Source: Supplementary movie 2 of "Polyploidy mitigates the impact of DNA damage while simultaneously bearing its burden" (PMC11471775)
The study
The authors compare diploid and polyploid cells, mainly the human liver cancer line Huh7, for DNA damage, cell cycle progression and response to DNA-damaging drugs. Some Huh7 lines grow stably as polyploid cells.

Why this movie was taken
It belongs to the time-lapse comparison of diploid and stable polyploid Huh7-Fucci cells, apparently in the part without drug. The three movies follow a diploid cell, a mononuclear polyploid cell (this one) and a binuclear polyploid cell. Fucci reports cell cycle phase: AzaleaB5 (red) alone marks G1, h2-3 (green) alone marks S, and both together mark G2/M. There is no separate DNA or spindle marker. Single panel, red and green on black; a white arrowhead in the first frame points to one red cell, presumably the one to follow. The methods give widefield fluorescence imaging every 15 min for up to 114 h; the time span of this clip is not stated, and no clock or scale bar is visible in the two frames seen.

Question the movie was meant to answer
How does a polyploid cell with one nucleus go through its cell cycle, and does it divide, and if so how?

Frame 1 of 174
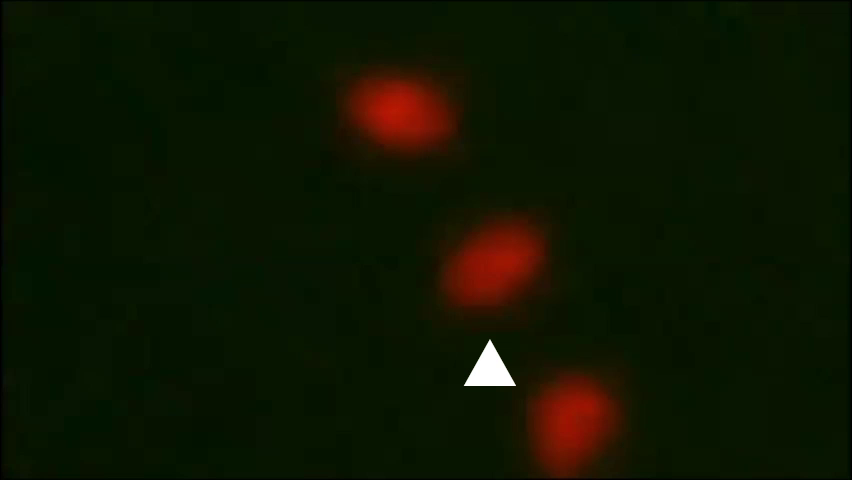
The arrowed Huh7 cell is in G1: AzaleaB5 fills its nucleus with no detectable h2-3, so it has probably not yet begun to replicate its DNA, although this reporter cannot separate an active G1 from quiescence. In Fucci sensors of this type, AzaleaB5 rides on a Cdt1 fragment that the CUL4-Ddb1 ligase destroys during S phase, and h2-3 on a Geminin fragment that APC/C-Cdh1 destroys from late mitosis through G1. A normal cycle should therefore run from AzaleaB5 alone, to h2-3 alone in S, to both in G2/M, then back to AzaleaB5 alone after division.

The signal forms one smooth oval, consistent with all the chromosome sets sharing a single nucleus, but the polyploidy comes from the authors' description, since no DNA marker is present. The two neighbours also carry AzaleaB5 alone, so they are in G1 too, perhaps as recent sisters or by chance.

The experiment asks whether a cell with extra genomes and, probably, extra centrosomes still completes this sequence. It might divide into two, split into three or more through a multipolar spindle, fail cytokinesis and become binucleate, or skip mitosis. Without a spindle marker, the number and size of daughter nuclei will have to tell us.

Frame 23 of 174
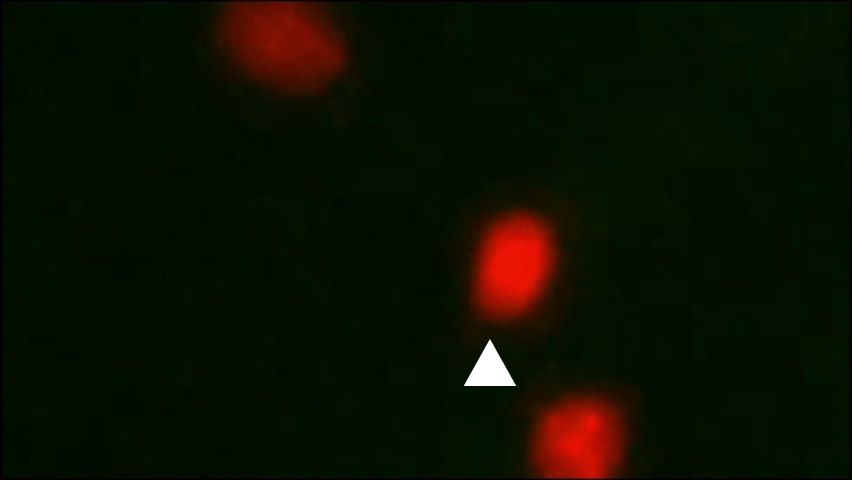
The arrowed cell stays in G1 and keeps loading its nucleus with AzaleaB5, which climbs steadily from the first frames to about frame 16 and then stays high, with no h2-3 detectable. The likely reason is that CUL4-Ddb1 recognises the Cdt1 fragment only on PCNA at replicating DNA; before replication starts, synthesis outruns destruction and the reporter builds up. Every third frame repeats the one before, so if each new image is one 15-min acquisition, a frame is worth 10 min on average and this is nearly 4 h of G1. The nucleus also turns and looks narrower at first, so a thicker nucleus or a focus change could add to the brightening.

The nearer neighbour brightens too, as expected if it is also still in G1. The other moves away early; its nucleus spreads to well over its first area and dims by about a fifth, then holds that level. That fits flattening, which spreads the same reporter over more area, better than Cdt1 loss. The unequal trends argue against a simple change in illumination.

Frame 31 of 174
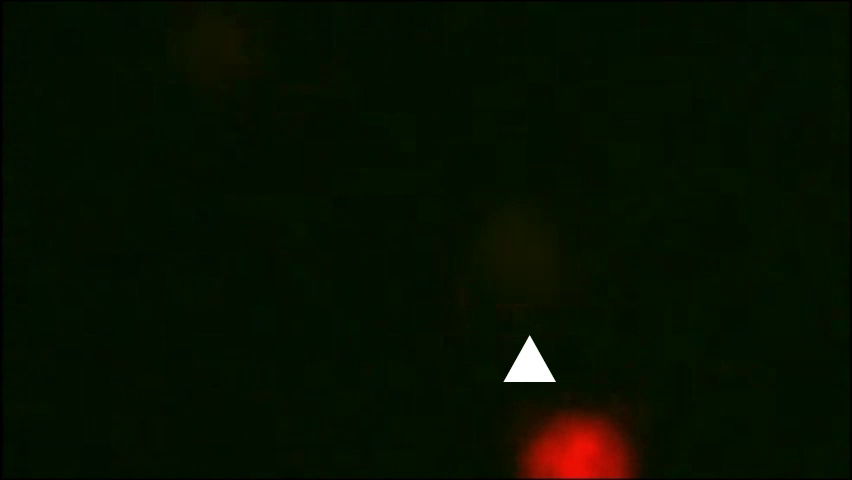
The arrowed cell has very probably left G1 and begun replicating its DNA. Its nucleus holds full AzaleaB5 through frame 27, then loses more than nine tenths of it by frame 31, within about 45 min at 10 min per frame. So steep a fall, in a nucleus that keeps its place and outline, fits active destruction: PCNA loaded at replication forks probably lets CUL4-Ddb1 capture the Cdt1 fragment, so that clearance overtakes synthesis. The nearer neighbour stays bright, which rules out bleaching or a lamp change, and no leakage suggests nuclear rupture.

The farther neighbour holds its level until the same frames and then empties in step, so it probably starts S phase at nearly the same time. Near-synchronous S entry would fit sisters, but does not prove it.

h2-3 is barely detectable, at most a faint trace in the arrowed nucleus. Geminin reporter probably lags because it must accumulate and mature after APC/C-Cdh1 switches off; its rise would confirm S phase.

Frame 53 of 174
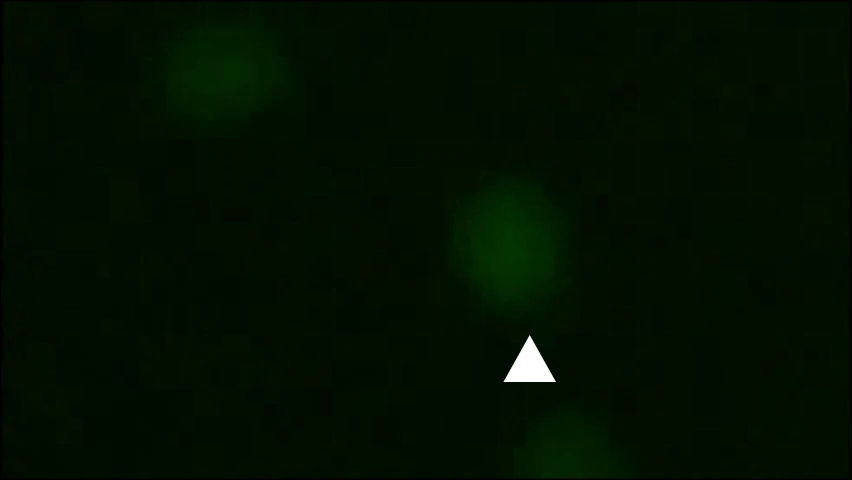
The arrowed cell is now in S phase. Its nucleus gains h2-3, faint by frame 38 and clearly stronger by frame 53, while AzaleaB5 stays undetectable. Geminin reporter can build up only if APC/C-Cdh1 is off, and the continued absence of the Cdt1 reporter implies that CUL4-Ddb1 is still destroying it on PCNA, so replication is probably ongoing, nearly 4 h after frame 31 at 10 min per frame. The h2-3 level tracks accumulated protein, not how much DNA has been copied.

The nearer neighbour repeats the order: it loses most AzaleaB5 between frames 35 and 38, then shows h2-3 from about frame 46. The farther one gains h2-3 too. With all three entering S within about 2 h, near-synchrony no longer singles out two cells as sisters.

The arrowed nucleus remains one oval and enlarges, perhaps as its DNA content rises, though brighter signal also widens a blurred edge.

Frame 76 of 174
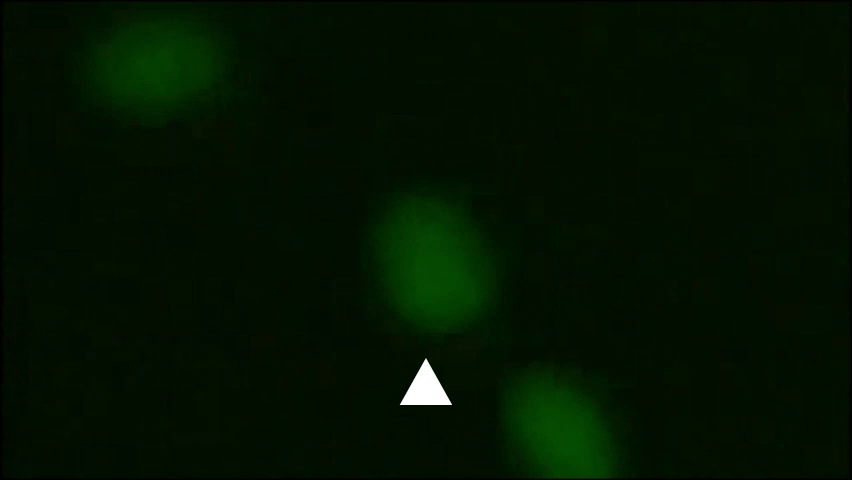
The arrowed cell remains in S phase and is building up more Geminin reporter: h2-3 rises gradually, most clearly between frames 57 and 68, and is brightest at frame 76. The nucleus has not shrunk, so this is probably net accumulation with APC/C-Cdh1 still off, not compaction. AzaleaB5 has not returned, so CUL4-Ddb1 is probably still finding PCNA on replicating DNA, and G2 has not begun by this reporter.

At 10 min per frame, the AzaleaB5-free period is now about 7.5 h, an ordinary S-phase length so far for a human cancer line. Extra genomes need not lengthen S phase in proportion, since they also bring extra replication origins.

The arrowed nucleus rounds up, then becomes oval again, but stays single with h2-3 confined to it; nothing suggests nuclear envelope breakdown or division. Both neighbours also gain h2-3 without AzaleaB5, although the closer one narrows by frame 76, which may concentrate its signal.

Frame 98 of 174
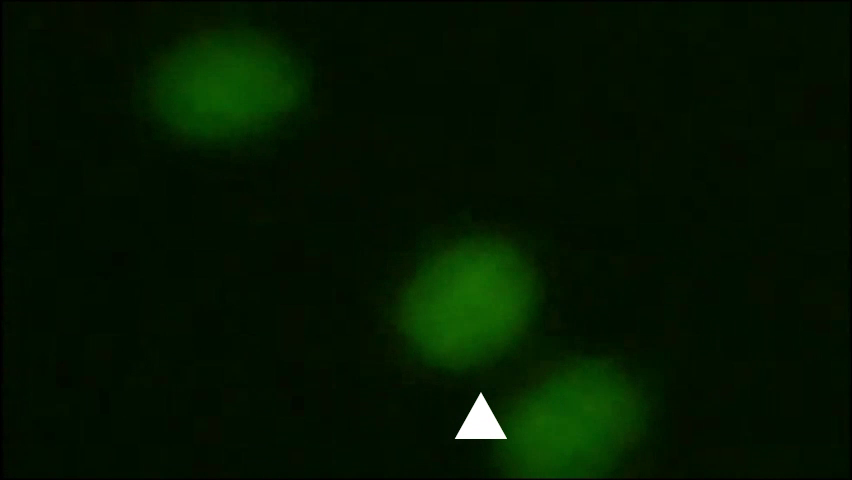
The arrowed cell is finishing S phase and is probably just crossing into G2. Its nucleus keeps accumulating Geminin reporter, with h2-3 rising steadily by almost half between frames 76 and 98, so APC/C-Cdh1 is still off. All three nuclei brighten, so a shared imaging change could contribute.

From about frame 89 a faint AzaleaB5 component joins h2-3 in the arrowed nucleus and strengthens through frames 95 and 98, with weaker traces in the neighbours. Once replication ends and PCNA leaves the DNA, CUL4-Ddb1 can no longer capture the Cdt1 fragment, so newly made reporter survives. The signal is weak, but it grows faster than h2-3, which bleed-through alone would not explain; a continued rise would confirm G2. At 10 min per frame, the cell has by now spent about 11 h largely without AzaleaB5. A passing AzaleaB5-positive cell, in G1, shows that this reporter remained detectable meanwhile.

The arrowed nucleus stays single and becomes rounder, without division. The nearer neighbour's nucleus approaches and then separates, which reflects cell movement, not a binucleate state.

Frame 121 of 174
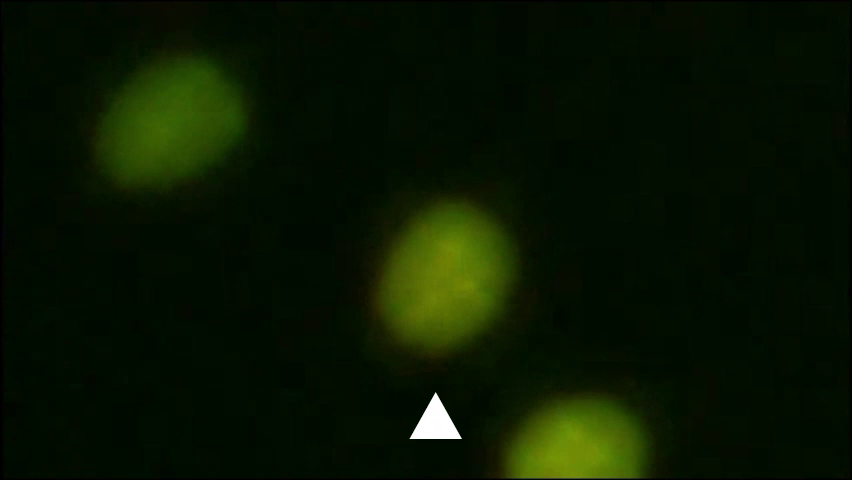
The arrowed cell has entered G2: its nucleus regains AzaleaB5, weakly through frame 109 and then clearly from frame 113 to 121, while keeping h2-3. This confirms the trace at frame 98. Replication has probably ended, so PCNA no longer presents the Cdt1 fragment to CUL4-Ddb1. The return takes hours, whereas the loss took about 45 min, as expected if recovery must wait for new protein to be made and mature; the true end of S phase therefore probably precedes the visible rise. At 10 min per frame, AzaleaB5 was largely absent for about 11–14 h, depending on whether the first trace or the clear return is counted.

Persistent h2-3 means APC/C-Cdh1 is still off, so the cell has not slipped back to G1 without dividing. The nucleus remains one oval with both reporters confined to it, so the envelope appears intact and mitosis has not begun.

The nearer neighbour turns double-positive almost in step. The farther one does so more weakly, which could reflect a slightly later G2 or simply lower reporter expression.

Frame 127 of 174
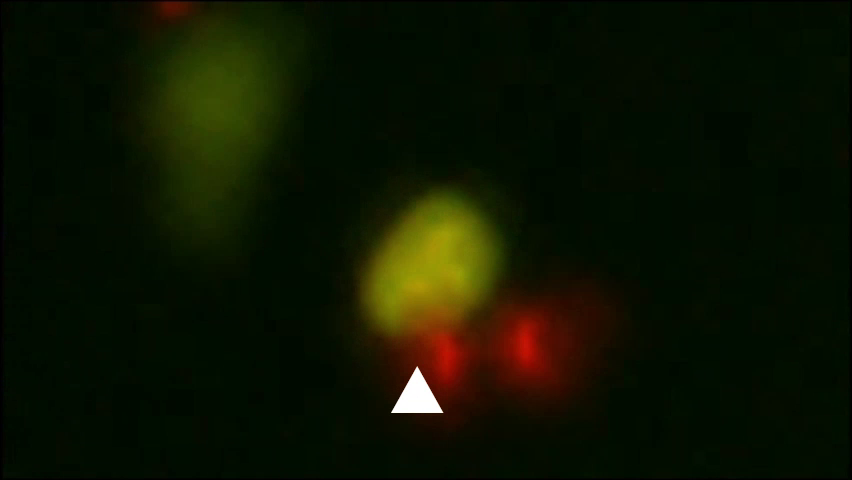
The two neighbours enter mitosis while the arrowed cell waits in G2. In the farther neighbour, the nuclear envelope has probably broken down by frame 125: its sharp nuclear signal abruptly becomes a dim, elongated haze as the reporters spread into the cytoplasm. The nearer neighbour blurs at frame 124, rounds up, then by frame 127 holds two parallel AzaleaB5 bars without detectable h2-3, about 30 min later at 10 min per frame. This fits late anaphase or telophase: active APC/C has destroyed the Geminin reporter, while AzaleaB5 appears concentrated on or around two separating chromosome sets. Two plates indicate a bipolar division, although its completion and this neighbour's ploidy are unknown.

The arrowed nucleus remains one sharp oval, with AzaleaB5 rising relative to h2-3, so its envelope appears intact and APC/C still off. It lost AzaleaB5 before the nearer neighbour but has not divided, suggesting a longer S–G2 period.

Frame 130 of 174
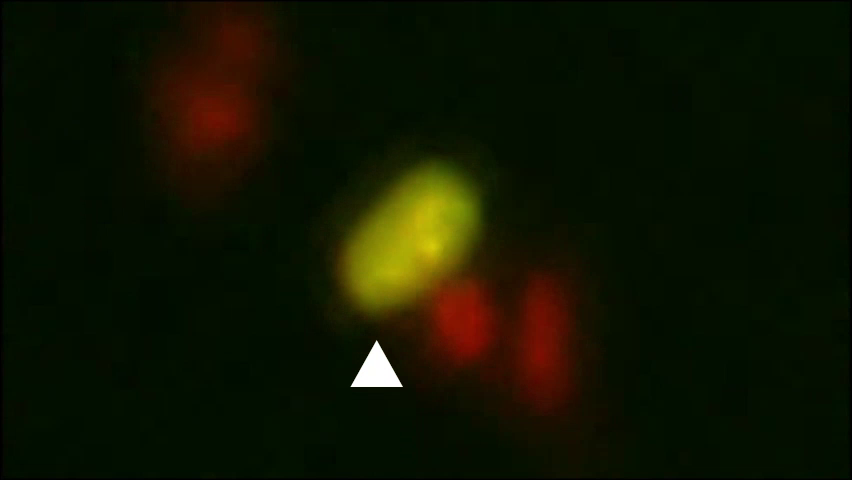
Both neighbours are leaving mitosis, while the arrowed cell still waits in G2. The farther neighbour keeps both reporters in its diffuse haze through frame 129, then has lost h2-3 by frame 130. AzaleaB5 remains, so this is selective destruction rather than leakage: the spindle checkpoint has probably been satisfied, letting APC/C clear the Geminin reporter at anaphase onset. At 10 min per frame, it spent about 45 min with its envelope open. AzaleaB5 is patchy, with one brighter mass and a fainter one, but the blur hides how many chromosome sets have separated.

The nearer neighbour's two narrow bars broaden into two separate AzaleaB5-positive bodies as the surrounding haze fades. This fits envelopes reforming and re-importing the reporter into two G1 daughter nuclei; cytokinesis itself is not visible.

The arrowed nucleus narrows but keeps a defined edge and both reporters, so APC/C is still off and mitosis has not visibly begun.

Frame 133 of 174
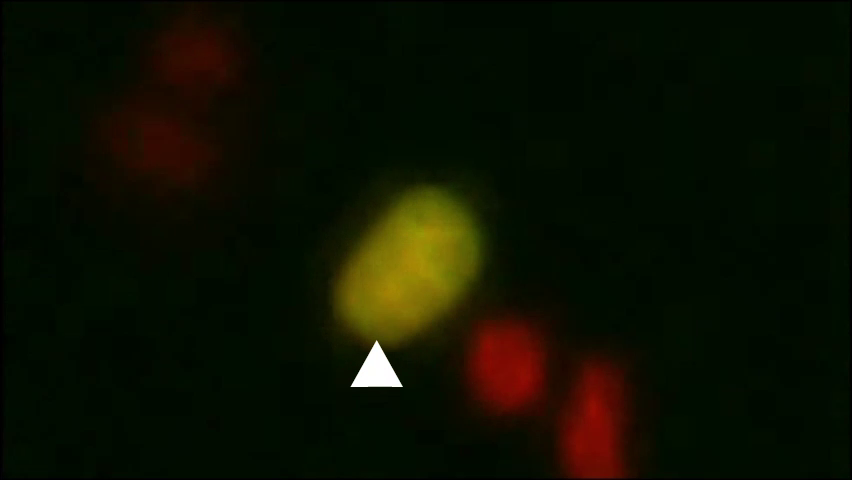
The farther neighbour has very probably split its chromosomes two ways: its diffuse AzaleaB5 resolves through a two-lobed stage into two separate faint bodies by frame 133, still without h2-3. This settles the ambiguity at frame 130 in favour of a bipolar division, as in the nearer neighbour, although cytokinesis is not visible. The nearer neighbour's daughter nuclei sharpen and brighten as the surrounding haze fades, consistent with reformed envelopes re-importing the Cdt1 reporter in early G1. One broadens while the other stays narrow, perhaps because it lies edge-on.

The arrowed cell still has not divided, a little over 3 h after AzaleaB5 clearly returned at 10 min per frame. Its nucleus stays a single, defined oval, so its envelope appears intact. At frame 133 h2-3 is about a fifth weaker than at frame 130, but AzaleaB5 also dips, so a focus or exposure change explains much of it. Only a continued, selective loss of h2-3 without envelope breakdown would suggest that APC/C-Cdh1 is switching on and the cell is skipping mitosis.

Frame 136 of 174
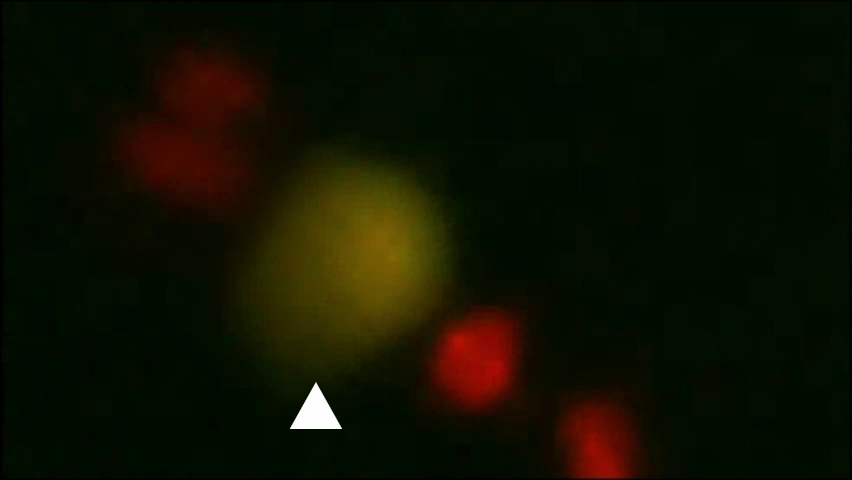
The arrowed polyploid cell has entered mitosis. Its nucleus narrows but keeps a sharp edge and both reporters through frame 135; by frame 136 both have spread through a much larger, rounded, dimmer haze. This fits nuclear envelope breakdown within one 15-min interval, with nuclear proteins diluting into a rounding cell, probably driven by CDK1–cyclin B. Sudden nuclear rupture could also release the reporters, but the rounding and the neighbours' similar sequence favour mitosis.

h2-3 persists, so APC/C has not yet cleared the Geminin reporter and anaphase has probably not begun; the cell is not skipping mitosis. A slightly AzaleaB5-richer patch lies off-centre, perhaps near the chromosomes, but reveals neither plate number nor spindle polarity.

At 10 min per frame, envelope breakdown comes about 17.5 h after AzaleaB5 was lost and roughly 2 h after the neighbours'. Their paired daughter nuclei remain in G1, with AzaleaB5 alone.

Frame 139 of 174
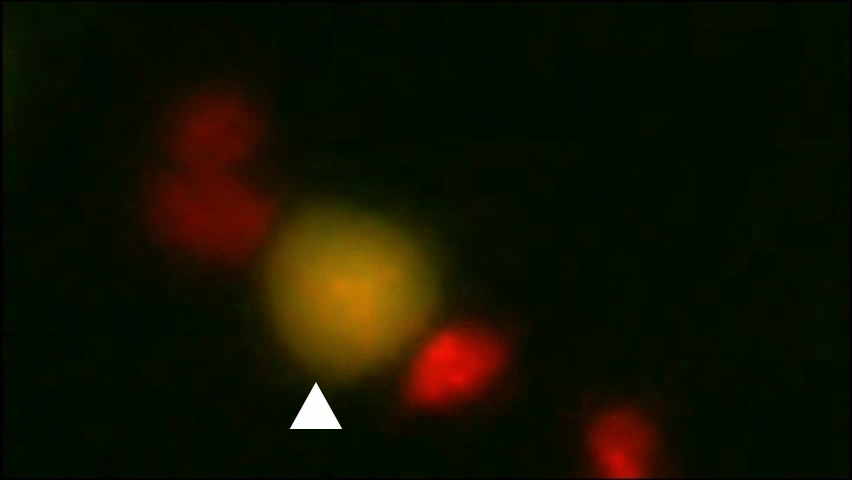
The arrowed cell remains in mitosis, apparently in prometaphase or metaphase, and may be building a multipolar spindle. Its reporter haze contracts and brightens into a compact sphere, consistent with further rounding as cortical actomyosin tightens and the cell pulls in its edges, which concentrates the released proteins.

Within the sphere, AzaleaB5 is diffusely central at frame 137, then by frame 139 outlines a faint branched shape with about three short arms. If the reporter clings to chromosomes, as in the nearer neighbour's two bars, this could be a Y-shaped plate held between three spindle poles, as extra centrosomes can produce in other polyploid cells. A tilted or still-uncongressed bipolar plate remains possible.

h2-3 persists about 30 min after envelope breakdown was first seen, at 10 min per frame, so APC/C-Cdc20 has probably not been fully released by the spindle checkpoint. AzaleaB5 gains relative to h2-3, but the daughter nuclei next door brighten too, so this does not establish Geminin loss.

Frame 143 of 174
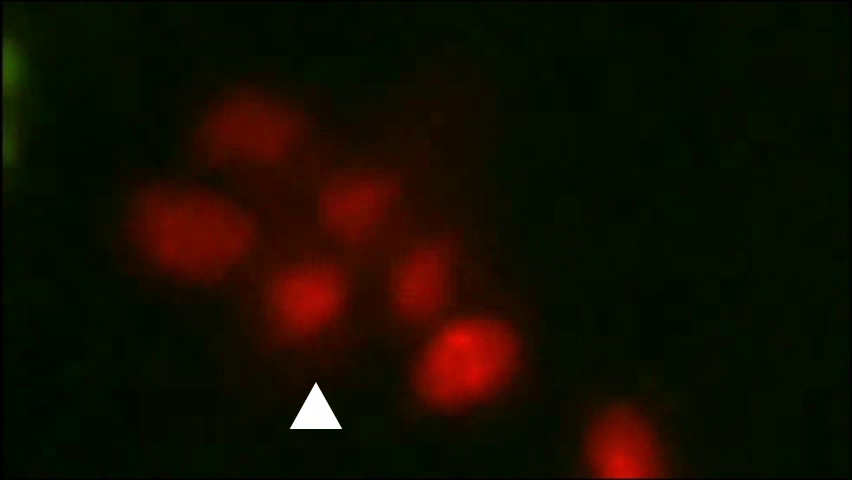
The arrowed polyploid cell has divided its chromosomes three ways. It loses h2-3 between frames 139 and 140 while keeping AzaleaB5, so APC/C has probably destroyed the Geminin reporter at anaphase onset. An h2-3-positive cell entering the field by frame 143 shows that this reporter is still detectable. The rounded cell's haze becomes roughly triangular at frame 140, resolves into three bodies by frame 142, and clears by frame 143 as the three sharpen. This fits three nuclei re-forming and importing the Cdt1 reporter in early G1, and it strongly supports the Y-shaped, tripolar plate suspected at frame 139.

Extra centrosomes are the likely cause, though unseen here. Envelope breakdown to h2-3 loss took about 45 min at 10 min per frame, against about 30 and 45 min in the two neighbours, so three poles did not visibly prolong the checkpoint arrest.

The nuclei look broadly similar in size, but their chromosome shares are unknown and probably uneven: in other cancer cells, multipolar mitoses distribute chromosomes almost at random [PMC2289843]. Cytokinesis is not visible, so three nuclei need not mean three cells: two could still share one cytoplasm.

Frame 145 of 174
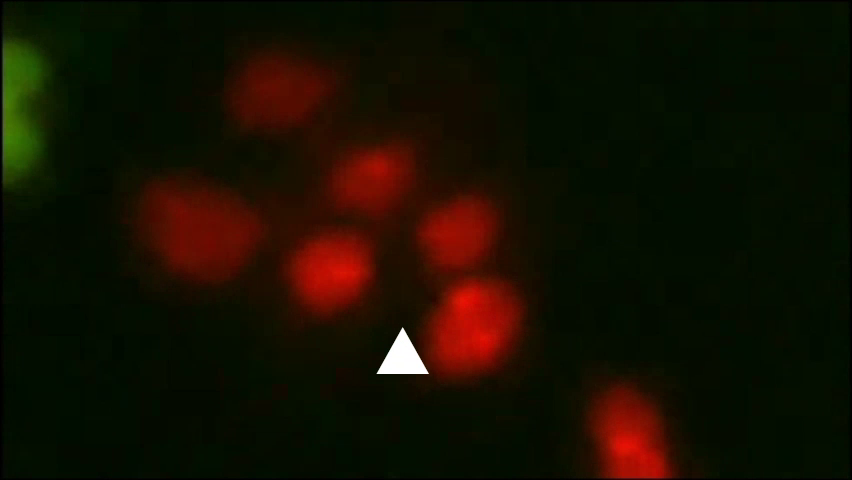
The three nuclei from the arrowed polyploid cell are consolidating as early G1 nuclei. All three become rounder, sharper and brighter in AzaleaB5 by frame 145, while the faint haze between them fades. This fits resealed envelopes importing the remaining cytoplasmic Cdt1 reporter as the chromatin decondenses and the nuclei expand, with new synthesis perhaps contributing. The nucleus that looked narrow fills out most, although turning could add to this. None shows h2-3, so APC/C-Cdh1 is probably on, while the h2-3-positive cell at the edge of the field confirms that the reporter can still be seen.

The three stay distinct, which strengthens the case for a tripolar division. Two move slightly apart while the third keeps its distance, but cytokinesis remains unproven because the cytoplasm and membrane are unlabelled. Their unequal AzaleaB5 does not measure DNA shares.

A fourth bright nucleus, larger and just outside the trio, is a daughter of the nearer neighbour, already in G1 before this division. Frame 144 repeats frame 143, so the change occurs within one acquisition, about 15 min.

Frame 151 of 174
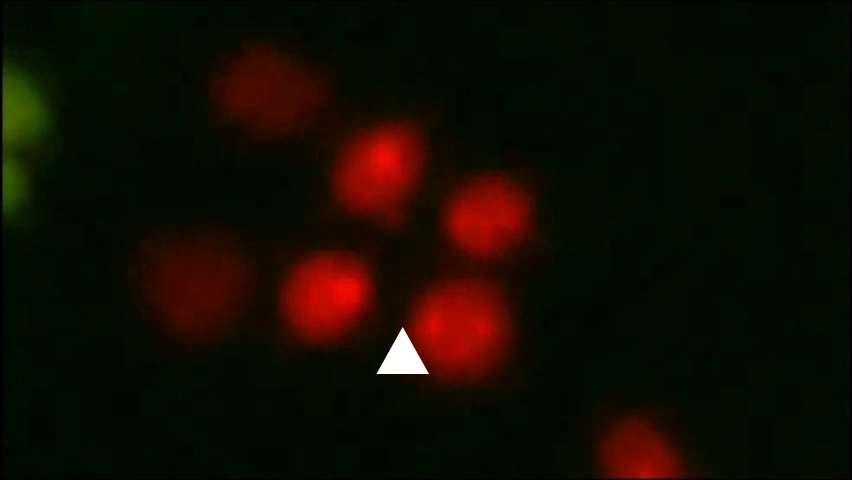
The three daughter nuclei of the arrowed polyploid cell are progressing through early G1. All three gain AzaleaB5, the two initially dimmer ones most. With APC/C-Cdh1 probably on (no h2-3) and no replication-linked destruction of the Cdt1 fragment, new synthesis and continued import can both fill them. The rise is not a global lamp change, because two faint nuclei, the farther neighbour's daughters, do not brighten, and one dims by about a third while keeping its outline. That could reflect early Cdt1 loss or focus, but S entry is unproven.

All three sibling nuclei move apart, two pairs by roughly a third and the closest pair by about a sixth. This favours separate, re-spreading daughter cells, but the closest pair could still share one cytoplasm. None fuses with another, and all three survive so far.

From about frame 146 one daughter carries a small AzaleaB5-positive bump at its edge. It could be a nuclear bleb or a micronucleus around a chromosome left behind at the three-way anaphase, though the blur cannot separate it from the nucleus.

The fourth bright nucleus, now beside the arrowhead, is the nearer neighbour's daughter; it holds steady and is not a fourth product of this division.

